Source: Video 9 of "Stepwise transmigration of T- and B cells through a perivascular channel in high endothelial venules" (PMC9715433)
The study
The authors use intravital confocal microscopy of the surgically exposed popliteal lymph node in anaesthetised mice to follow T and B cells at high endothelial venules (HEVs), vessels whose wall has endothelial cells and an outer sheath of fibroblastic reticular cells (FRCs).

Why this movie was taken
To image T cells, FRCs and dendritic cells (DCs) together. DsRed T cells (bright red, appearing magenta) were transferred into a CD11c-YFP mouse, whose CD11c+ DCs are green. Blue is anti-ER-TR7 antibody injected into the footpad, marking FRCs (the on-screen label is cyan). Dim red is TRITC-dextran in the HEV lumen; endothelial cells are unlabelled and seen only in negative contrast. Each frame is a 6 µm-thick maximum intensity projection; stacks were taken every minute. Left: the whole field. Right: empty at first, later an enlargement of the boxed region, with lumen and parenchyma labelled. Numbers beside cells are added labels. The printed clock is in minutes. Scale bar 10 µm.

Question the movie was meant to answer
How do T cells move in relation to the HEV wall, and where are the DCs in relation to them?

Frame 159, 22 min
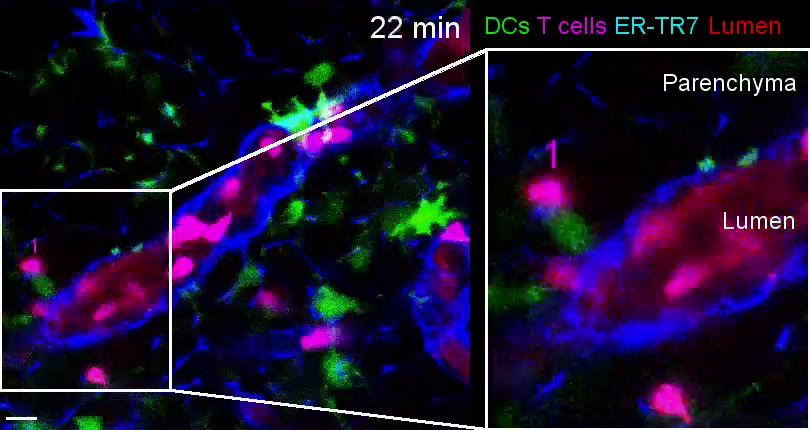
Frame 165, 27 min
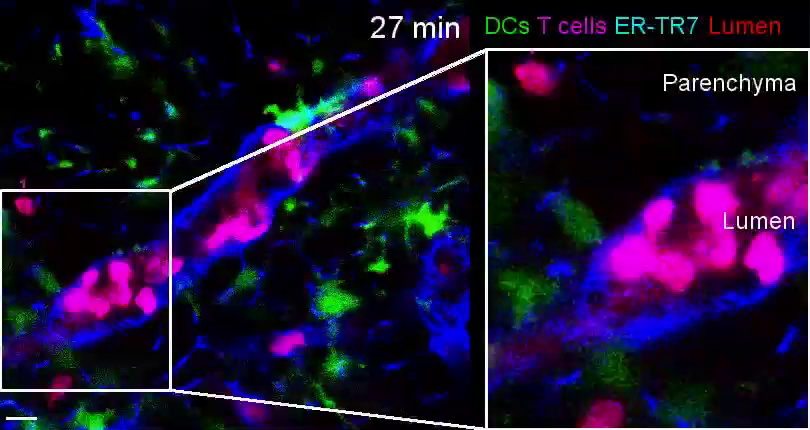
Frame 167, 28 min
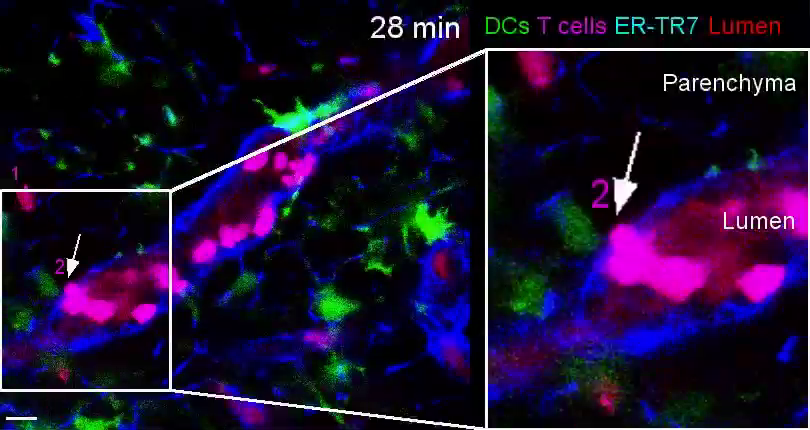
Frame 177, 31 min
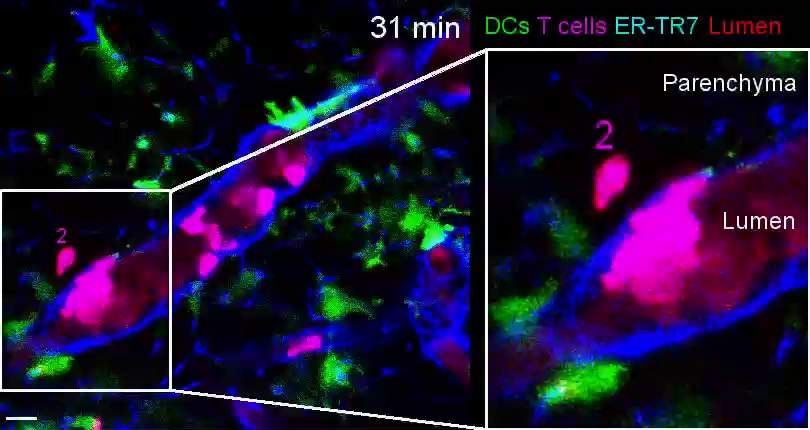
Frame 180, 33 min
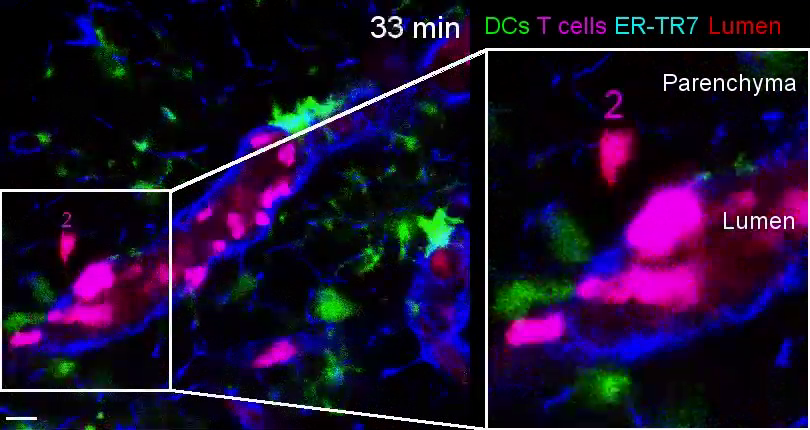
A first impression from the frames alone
Six T cells use one short stretch of FRC sheath over about 37 minutes, including after a quiet period. Seen: T cells 1-6 cross within roughly 5 µm of one another at 20-21, 28-31, 34-41 and 54-57 min, although T cells line most of the inner wall. No numbered exit occurs elsewhere. Reuse by T cell 6 about 13-15 min after T cell 5 argues against simple cell-to-cell following. Inference: this stretch has a lasting property, such as a weak seam between FRCs, thin basement membrane, a local chemokine or DC cue, or an endothelial exit point just inside it. This is probably close to the authors' intended finding, but the mechanism stays open.

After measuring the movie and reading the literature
T cells reuse one vessel exit, already reported
In this movie six of six labelled T cells leave a lymph-node blood vessel through the same roughly 5-micrometre stretch of its outer sheath within about 36 minutes, which the authors already show, number and call the same site in their Figure 5C.

The test that would settle this, 3D tracking of every exit from the vessel, cannot be run on one 6 um slab. What follows concerns six numbered T cells in one venule of one mouse.

T cells entering a lymph node cross the endothelium of a high endothelial venule, crawl in a narrow channel, then pass an outer sheath of fibroblastic reticular cells. The first reader saw six T cells pass that sheath at one place. That holds: 6 of 6 lie at 16.3-20.6 um along a 112 um wall, at the stated times. Those positions used hand-placed windows, so I added a scan without seeds and with local drift correction. It finds the same site at 15-22.5 um and no sheath-spanning T-cell signal between 37.5 and 100 um, although T cells touch the inside there.

Several results cut the other way. The scan also flags a parked cell at 27.5-35 um and the unresolved narrow tip. Unnumbered T cells appear outside the wall at 41 and 47 min. Placing exits by T-cell occupancy makes the cluster unlikely for 12 exits (p 0.0007 both walls, 0.019 exit side), but not for 20 on the exit side (0.25), nor if exits rise steeply with density (0.58).

The interpretation is partly supported. A preferred exit is the likeliest reading (about 80%), and reuse is visible in 4 of 4 other movies opened, all selected to show it. The quiet-period argument fails as stated: a T cell sat about 8-10 um from the exit in 17 of 17 minutes from 37 to 53, and was gone when T cell 6 appeared at the exit. It is probably T cell 6, so following is not excluded. Such waits are ordinary: the paper gives 21 +/- 18 min.

Cause is untested. No gap is visible, but the sheath channel is near saturation. DC signal is mostly beside the exit in this slab; the paper's DC coverage is a 3D measure, so this does not contradict it.

The source paper prints this sequence as Fig 5C with the same numbers and arrow, maps such sites in 3D, shows T and B cells share them, relates them to DCs, and leaves the mechanism open. Neutrophil exit hotspots at pericytes are a known parallel. Real, but already reported; what remains is a density-weighted test worth doing in 3D.

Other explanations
1. Local supply or queueing: sole cause 15%, contributor about 50%. For: the wall's densest T-cell zone (25-30 um) is about 8 um from the exit, and T3-T5 leave nearly in file. Against: T-cell-rich wall at 50-62 um shows no sheath-spanning signal.
2. Cell-to-cell following: not excluded. The pause between T5 (out by 40-41 min) and T6 (crossing 54-55 min) is real, but the place was not empty. A T cell sat at 26-31 um in 17 of 17 minutes from 37 to 53; at 54 it is gone and T6 is at 19 um. T6 is probably that cell (about 70%); at one frame per minute, against a second cell at 46 um in the same frame, identity is inferred. It was near T4 and T5 as they left.
3. Slice choice or selective numbering: about 10% as full explanation; only 3D data could settle it, and the paper's 3D maps weigh against it.
4. DC cue: untested. In this slab YFP within 5 um of the exit is sparse: 0.7% of pixels at 20 um (max 8%), 6.4% at 15 um (max 44% at 3 min) falling to about 0 at 45-54 min. DCs are mostly beside the exit. One threshold, one slab; DC above or below is not seen.
5. Visible sheath gap: not seen; ER-TR7 at 12-20 um is 239-246 of 255 before the exits, but near saturation, so a fine seam is not excluded.
6. Drift or repeated frames: excluded.

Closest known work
Nearest: PMC9715433 (opened), the source paper; same cells, site and conclusion. Left as new: only a density-weighted check in one slab and the parked-cell detail; no new biology established. It cites earlier discrete HEV 'exit ramps' (its ref 11, not opened).
PMC9672103 (passages opened): neutrophil trans-pericyte hotspots near mast cells in inflamed venules; same kind of event, different cell and state.
PMC3448630 (passages opened): neutrophils use pericyte gaps and thin-matrix regions; candidate cause, untested here.
PMC10407253 (passages opened): first neutrophils prime endothelium for later ones; bears on following, but at the endothelial step.
PMC8437435, PMC9827561: abstracts only, endothelial hotspots.

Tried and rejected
Rejected: drift, frozen or repeated frames as cause. Weakened, not rejected: chance or density. Not seen but not excluded: sheath gap (near-saturated channel) and DC cover out of the slab. Dropped: the first reader's argument that the pause rules out following, because a T cell stayed beside the site throughout it. Dropped: 'no exits elsewhere', because unnumbered cells and the tip are unresolved. Side result: along one wall trace two cells fall within 5 um by chance in 58% of runs with six exits and 93% with ten, so a two-cell definition is permissive in 2D; this does not carry directly to the paper's 3D counts.

